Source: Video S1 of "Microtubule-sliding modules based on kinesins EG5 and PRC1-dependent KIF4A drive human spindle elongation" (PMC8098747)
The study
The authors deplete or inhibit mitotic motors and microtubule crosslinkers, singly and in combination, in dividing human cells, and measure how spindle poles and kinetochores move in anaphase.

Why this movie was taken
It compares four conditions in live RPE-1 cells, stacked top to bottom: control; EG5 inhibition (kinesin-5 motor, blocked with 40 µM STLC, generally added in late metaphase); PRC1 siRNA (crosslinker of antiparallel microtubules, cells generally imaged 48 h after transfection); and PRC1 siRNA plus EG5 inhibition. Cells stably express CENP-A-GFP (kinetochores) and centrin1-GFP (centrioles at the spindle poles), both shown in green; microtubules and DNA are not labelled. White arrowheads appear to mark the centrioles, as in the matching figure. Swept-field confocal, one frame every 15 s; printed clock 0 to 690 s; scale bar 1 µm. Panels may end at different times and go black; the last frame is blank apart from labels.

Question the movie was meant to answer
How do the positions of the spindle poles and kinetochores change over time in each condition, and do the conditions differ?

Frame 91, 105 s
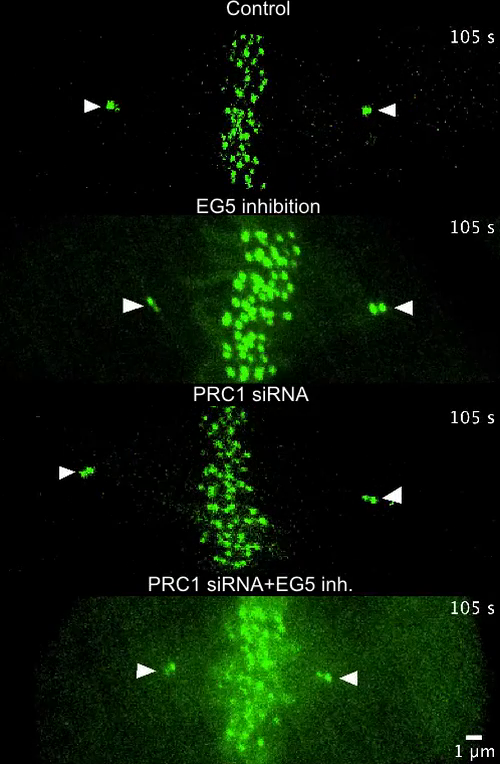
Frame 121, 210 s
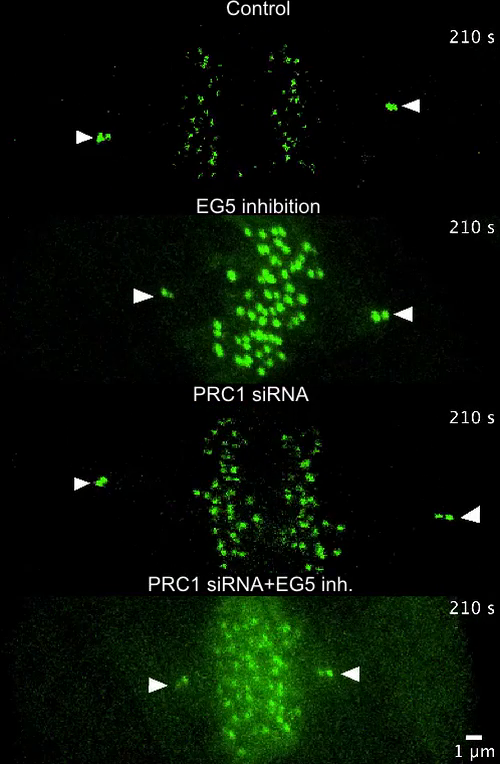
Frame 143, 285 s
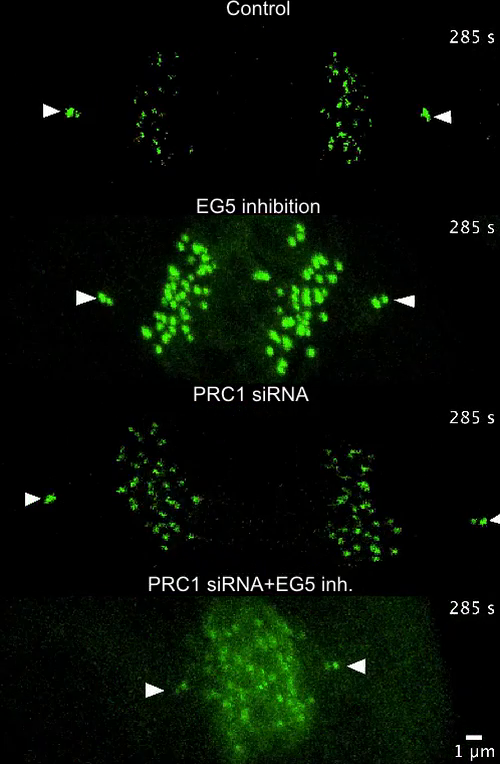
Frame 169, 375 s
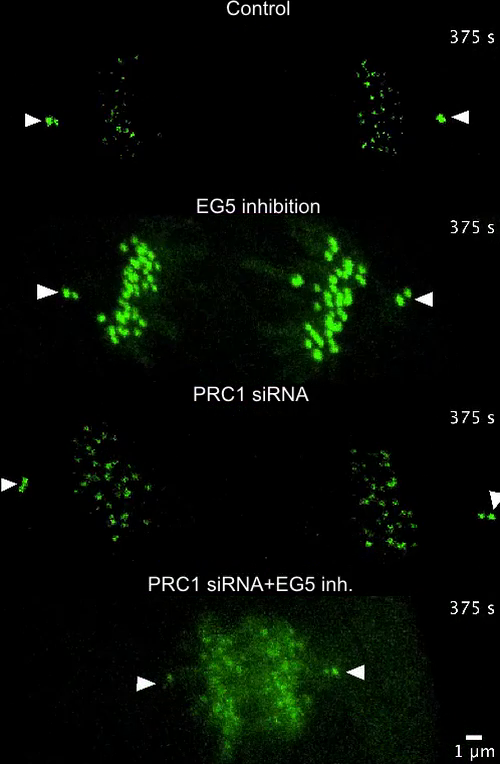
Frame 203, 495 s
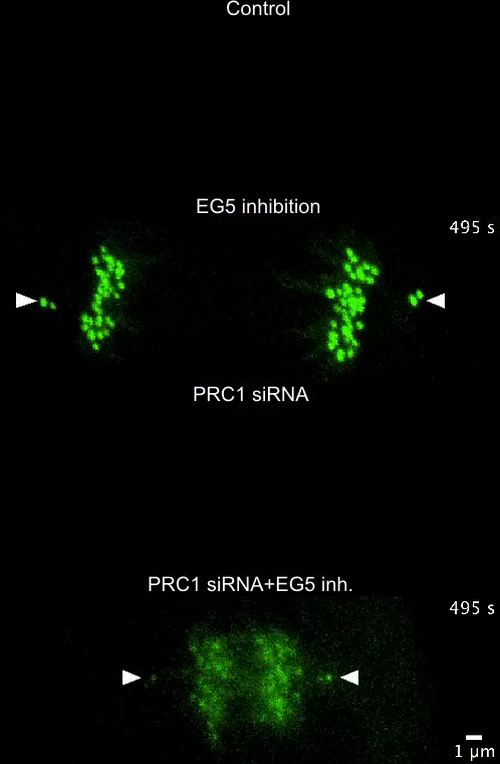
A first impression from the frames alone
Order of anaphase A and B appears reversed between the two single treatments. In the EG5-inhibited cell, sisters part and approach the poles between about 210 and 240 s while pole distance hardly changes. Kinetochore-to-pole distance then stays nearly level while the poles separate quickly. In the PRC1-depleted cell the poles separate from the first moment of sister splitting, with almost no early approach. The notes give totals but not this order in the EG5-inhibited cell. EG5 may contribute to the earliest outward push, with a PRC1-dependent process taking over tens of seconds later. Alternatively, a compressed spindle may simply delay pole movement.

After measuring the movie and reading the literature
Blocking EG5 delays pole separation: already reported
In the one EG5-blocked cell, chromosomes approach the poles a little more than usual before the poles move apart, but no clear delay can be resolved and the order is not reversed; the paper already reports a small average delay over many cells.

Sister chromosomes part by two routes: each set moves toward its pole (anaphase A) and the poles move apart (anaphase B). The first reader proposed that blocking EG5 puts A before B, while losing PRC1 puts B first. The test this needs, a resolved lag in the EG5-inhibited cell that is longer than in control, came out against it.

In the one EG5-inhibited cell, sister separation starts at about 208 s and pole separation at 204-218 s depending on the fitting window. The lag of −4 to +10 s is below the 15 s frame interval. Between 210 and 240 s the poles separate by 1.1 µm, and kinetochores go on approaching the poles afterwards, pausing only at about 255-285 s. What survives is a milder skew: pole separation supplies 47% of sister separation in the first 45 s, then 75-87%. The control figure is 64% and the PRC1-depleted figure 75%. In the one PRC1-depleted cell, poles move with the sisters or slightly before them, as the reader said, but they were already drifting apart before splitting.

The one control cell lags by 17-26 s on a noisy fit. One KIF4A-depleted cell, with EG5 active, has an early pole share of about 33%, lower than the EG5-inhibited cell, although its fitted lag is only 6 s. So an early lean toward anaphase A is not specific to loss of EG5. In-plane untilting is unlikely, because slant grew during the approach; tilt in depth cannot be tested, and no other EG5-only cell was found in the three other movies opened.

The source paper already reports the group effect. Its text says that EG5 inhibition delays the start of anaphase B relative to A, and Figure S1E plots this for 22 control and 21 treated cells, calling it small; the distributions overlap widely. Figure 1C shows kymographs, and Figure S1B the time courses. Figures 3 and S2 add no EG5-only lag. Only the same delay after PRC1 depletion is unplotted.

Seen: a modest early skew in one EG5-inhibited cell. Untested: its cause. Prior shortening of the spindle (17.3 to 14.1 µm) and loss of an early EG5 push both fit, and these movies cannot separate them. The handover from EG5 to a PRC1-dependent process is not favoured by the control or the KIF4A cell. Interest is low.

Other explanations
1. EG5 gives the earliest outward push and a PRC1-dependent process takes over. About 10%. For: the paper's mean delay under STLC; PRC1-siRNA poles move at once; lower early pole share in the EG5-inhibited cell. Against: the KIF4A-siRNA cell has active EG5 yet a lower early share; no lag resolved in the EG5-inhibited cell; the control, with both modules, lags at least as long; the PRC1 cell was already elongating.

2. Prior spindle shortening causes the early deficit. Compatible with the best explanation and not separable from rival 1 here. For: shortening seen here and in Fig. S1G-J. Against: the KIF4A cell shows the skew at a steady 15.2 µm. The needed test, spindles shortened by other means, is not in these movies.

3. Untilting of a slanted plate. About 5% as sole cause. Against: in-plane slant was fitted and grows (about −0.21 to −0.31) during the approach. Not excluded: tilt in z, which cannot be measured on projections.

4. Sampling and noise. About 5% as sole cause of the share difference; for the lag itself this is decisive, since 15 s frames cannot resolve −4 to +10 s.

5. Choice of exemplar cells. In Fig. 1D the marked PRC1 exemplar is among the fastest (about 4.3 µm/min) and the marked EG5 exemplar among the slowest (about 1.3), which would exaggerate the contrast. However, my EG5 speed for 270-390 s, 2.8 µm/min, does not match that dot, so I cannot be sure that the dot is this cell.

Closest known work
PMC8098747 (opened; source paper): same cells, drug and A-to-B onset delay, n = 21 treated and 22 control. Nothing about the EG5 delay is left as new; only the delay in PRC1-siRNA cells is unplotted.

PMC5192431 (opened by keyword; Anaphase B review): kinesin-5 as midzone pusher or brake, citing Collins 2014 and Saunders 2007; no onset lag in the passages read.

PMC9393730 (search result only, not opened): Eg5 timing in RPE-1 spindle assembly, prophase and metaphase.

PMC12621997 (search result only, not opened): anaphase A and B coordination in C. elegans.

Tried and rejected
- My first version gave the EG5 lag as 10 s (0-28 s); refitting over other windows gives −4 to +10 s, so no lag is claimed.
- My first version said that the KIF4A cell 'lags'; its fitted lag is only 6 s with overlapping ranges, so only the early share is kept.
- First control fit collapsed in metaphase; refitted and cross-checked by spread.
- The spread measure puts PRC1 KK onset 10-15 s later than the fit, so poles may lead.
- Threshold artefact: rejected for EG5 (KK changes at most 0.14 µm from 135 to 315 s); PRC1 changes up to about 0.3 µm.
- In-plane untilting: rejected.
- Held frames: one value used per clock step.
- MKLP1+2 tracking failed.

